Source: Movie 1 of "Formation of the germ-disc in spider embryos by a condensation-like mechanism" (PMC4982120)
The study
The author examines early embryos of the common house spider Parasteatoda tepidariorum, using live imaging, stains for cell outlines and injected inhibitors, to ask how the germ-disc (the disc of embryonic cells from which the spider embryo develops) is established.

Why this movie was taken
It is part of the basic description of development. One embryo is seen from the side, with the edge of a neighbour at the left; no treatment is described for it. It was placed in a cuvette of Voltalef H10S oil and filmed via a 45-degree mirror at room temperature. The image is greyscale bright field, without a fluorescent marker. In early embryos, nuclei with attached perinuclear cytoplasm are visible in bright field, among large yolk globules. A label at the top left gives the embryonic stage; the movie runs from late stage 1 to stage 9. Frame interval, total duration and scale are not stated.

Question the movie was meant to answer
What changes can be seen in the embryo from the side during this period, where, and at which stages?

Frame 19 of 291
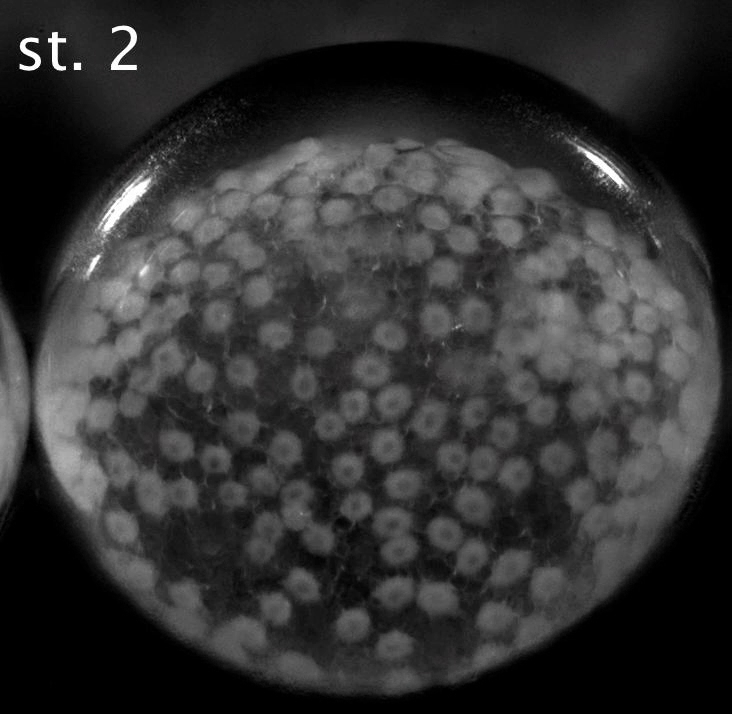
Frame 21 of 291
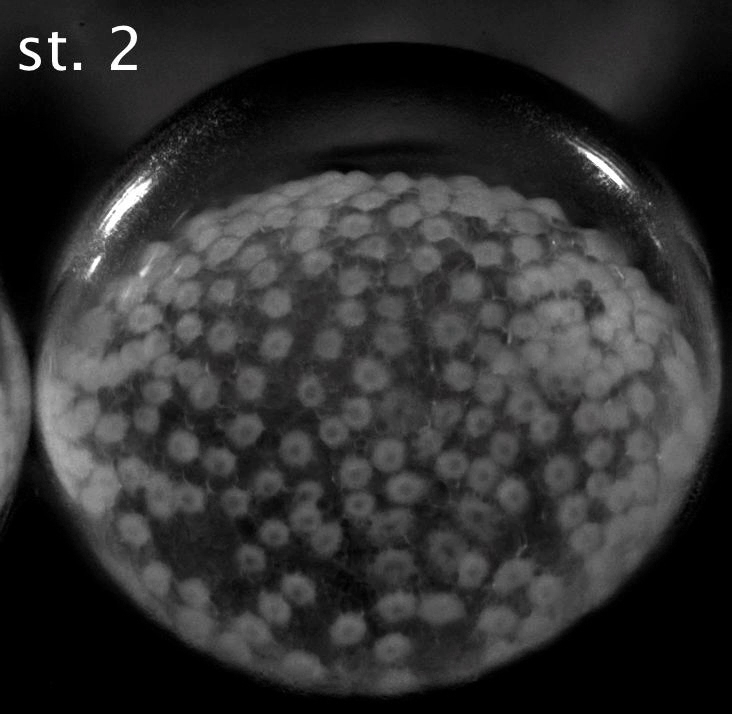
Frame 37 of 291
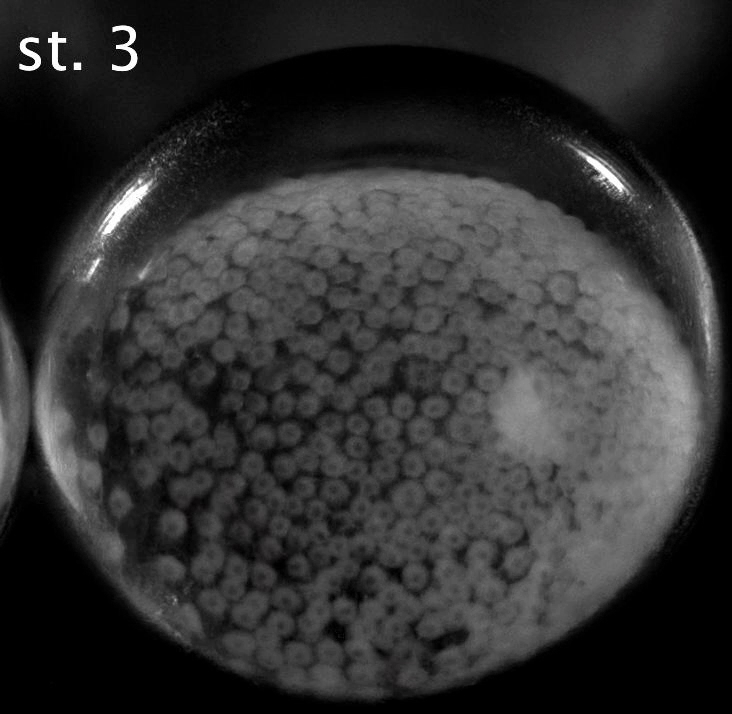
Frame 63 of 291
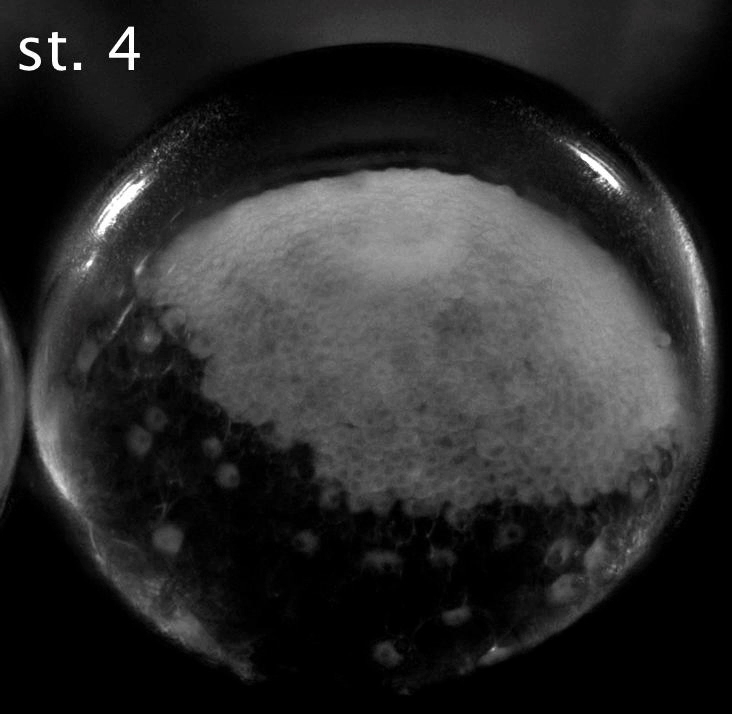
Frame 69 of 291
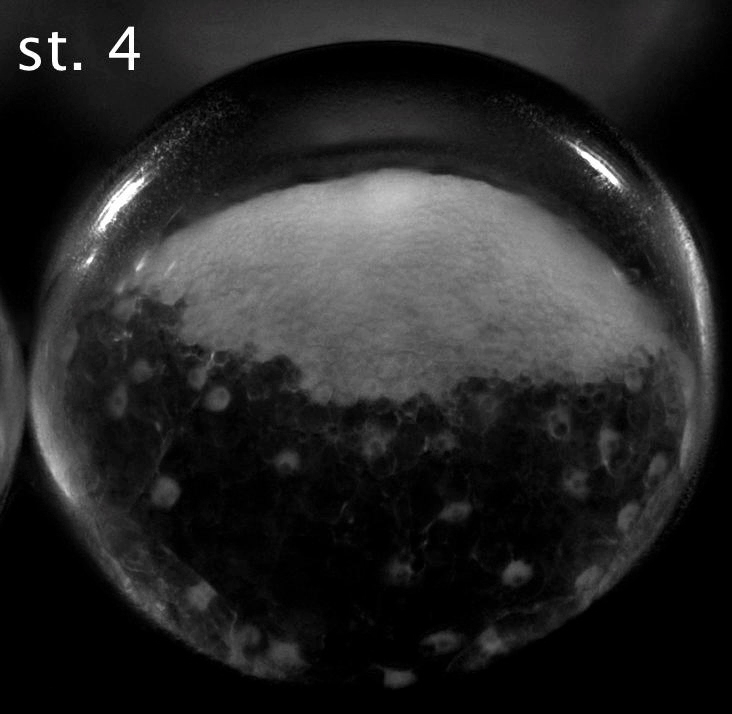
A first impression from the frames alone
The change from separate cells to a closed sheet appears to sweep across the disc as a front. Seen: at frame 34 the flank around and beyond the spot is nearly continuous, while cells on the other side are still round with yolk gaps. By frame 42 the smooth region is larger. At frame 50 most of the face is closed and gaps persist mainly toward the emptied margin. At frame 59 only a few holes remain near that rim. Inference: adhesion, yolk expulsion or a jamming-like density threshold may spread outward, rather than all cells contracting at once. Oblique viewing makes the far flank look more closed than it is, but it does not explain the later advance over the near face.

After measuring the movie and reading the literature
Yolk gaps fade centre-first in spider germ-disc
In the two spider embryos we could follow, the dark yolk gaps between pale cell centres fade first near the centre of the forming disc and gradually later outward, but the cells were already joined beforehand, so this is not loose cells becoming a sheet.

In bright field a young spider embryo looks like pale islands on dark yolk. Each island is an energid, a nucleus with its own cytoplasm. During stage 3 the dark spaces vanish as the germ-disc forms. The first reader saw a front turning separate cells into a sheet.

The order is real in the two embryos measured; the cell biology proposed is not supported. Stains in the source paper show a contiguous blastoderm at stage 2 with only a few true gaps. The dark spaces are mostly yolk inside joined cells. Adhesion, jamming and actomyosin cannot be tested here, as there is no membrane or yolk marker.

Yolk contrast rises smoothly with distance from the bright spot, the primary thickening, and a fixed level moves outward from about 7 to nearly 40 degrees between frames 34 and 54. It is a ramp. Frames are duplicated in pairs. In tracked tissue, half-loss comes near frame 41 at the centre and 47-48 at 40-60 degrees: one distinct image per 10 degrees. It survives the best-viewed area, one side only and log units and rim exclusion. A shorter track window gave a weak result (rho 0.19), and the far flank was already smoother before stage 3, so that part is largely viewing.

Movie 2, a top view of another embryo, repeats the order: 0.81 frames per 10 degrees, CI 0.52-1.03, 647 of 763 tracks, but the lag lies in the inner 24 degrees. Movie 8 looks similar by eye only.

Does the tissue shrink in the same order? The evidence is mixed. Energids are equally spaced at all distances and draw together at once. Area shows no outward delay in Movie 2, and no clear one over all main-movie tracks. Off the rim, however, the main movie does show one, 1.22 frames per 10 degrees, and the yolk-area difference disappears. The area method also recovers only two thirds of a synthetic delay. So separate timing of yolk loss and shrinkage holds in one of two embryos and is left open.

Divisions add patches of small energids, but size barely predicts contrast, and discs form with division blocked.

The nearest work is the source paper, which reports condensation around the thickening, yolk extrusion (Fig. S3b) and shows both ends of this change in Fig. 1d,e. No timing by distance was found there or in the passages of later work read. What is left as new is a modest description: visible yolk fades from centre outward, gradually, in two embryos.

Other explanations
1. Adhesion or jamming front, separate cells becoming a sheet. Against: the round bodies are energids inside joined cells, the dark gaps are mostly intracellular yolk, with few true gaps; ramp profile; no radial step in spacing. Adhesion and jamming themselves are untested. 3%.
2. Concurrent change crossing a visual threshold on a graded start. For: a check. Against: each track's own half-time lags in both embryos and in log contrast. 15% as the whole story.
3. Contraction itself delayed outward. For: main-movie off-rim area slope 1.22 (0.52-2.21), and the method recovers only 1.34 of a synthetic 2.0. Against: main all-track slope includes zero, Movie 2 slope is zero or negative (-0.42 from start, -0.07 from end), equal energid spacing. Open, about 30% for some delay.
4. Division wave making energids smaller. For: patches of small daughters below the spot at frames 32-40, size mosaic in Movie 8. Against: size barely predicts contrast (partial rho 0.01-0.19, a check, a weak test because LoG sizes reach small values late); discs form with division blocked. 15% contributory.
5. Viewing angle and haze. Explains much of the far right flank, not the near-face change at z>0.65 (slope 1.8). 10% as main cause.

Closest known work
PMC4982120 (source, opened) is nearest: same embryo, condensation around the primary thickening, yolk extrusion and area loss reported; what is left as new is only the centre-to-rim timing of the visible yolk fading. PMC9535882 (opened, passages): P. tepidariorum, uneven cell densities from about 15 h, apically constricted cells at the pole, a 'cell density shift' with cell tracking; the passages read give no yolk timing by distance, and its movies were not seen. PMC7082966 (opened, passages): review, nothing on timing. PMC3141654 (opened, passages): Cupiennius aggregates a blastopore but forms no dense disc. PMC7128004 and PMC9259616: seen as search results only.

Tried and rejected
Tracks seeded at frame 54: outer tissue unfinished, rho 0.19. Blind spot detection failed, replaced by seeded detection; frame-30 spot not used. The backtracked centre lies about 70 px from the bright spot at frame 34, so slopes were repeated with the spot as origin. Energid size as predictor: near null, weak test. Movie 2 untracked profile jumps at frame 53 when the detected spot moves, so the tracked version replaces it. Earlier claim of uncoupled yolk and tissue timing as the main finding: withdrawn after the off-rim bootstrap.

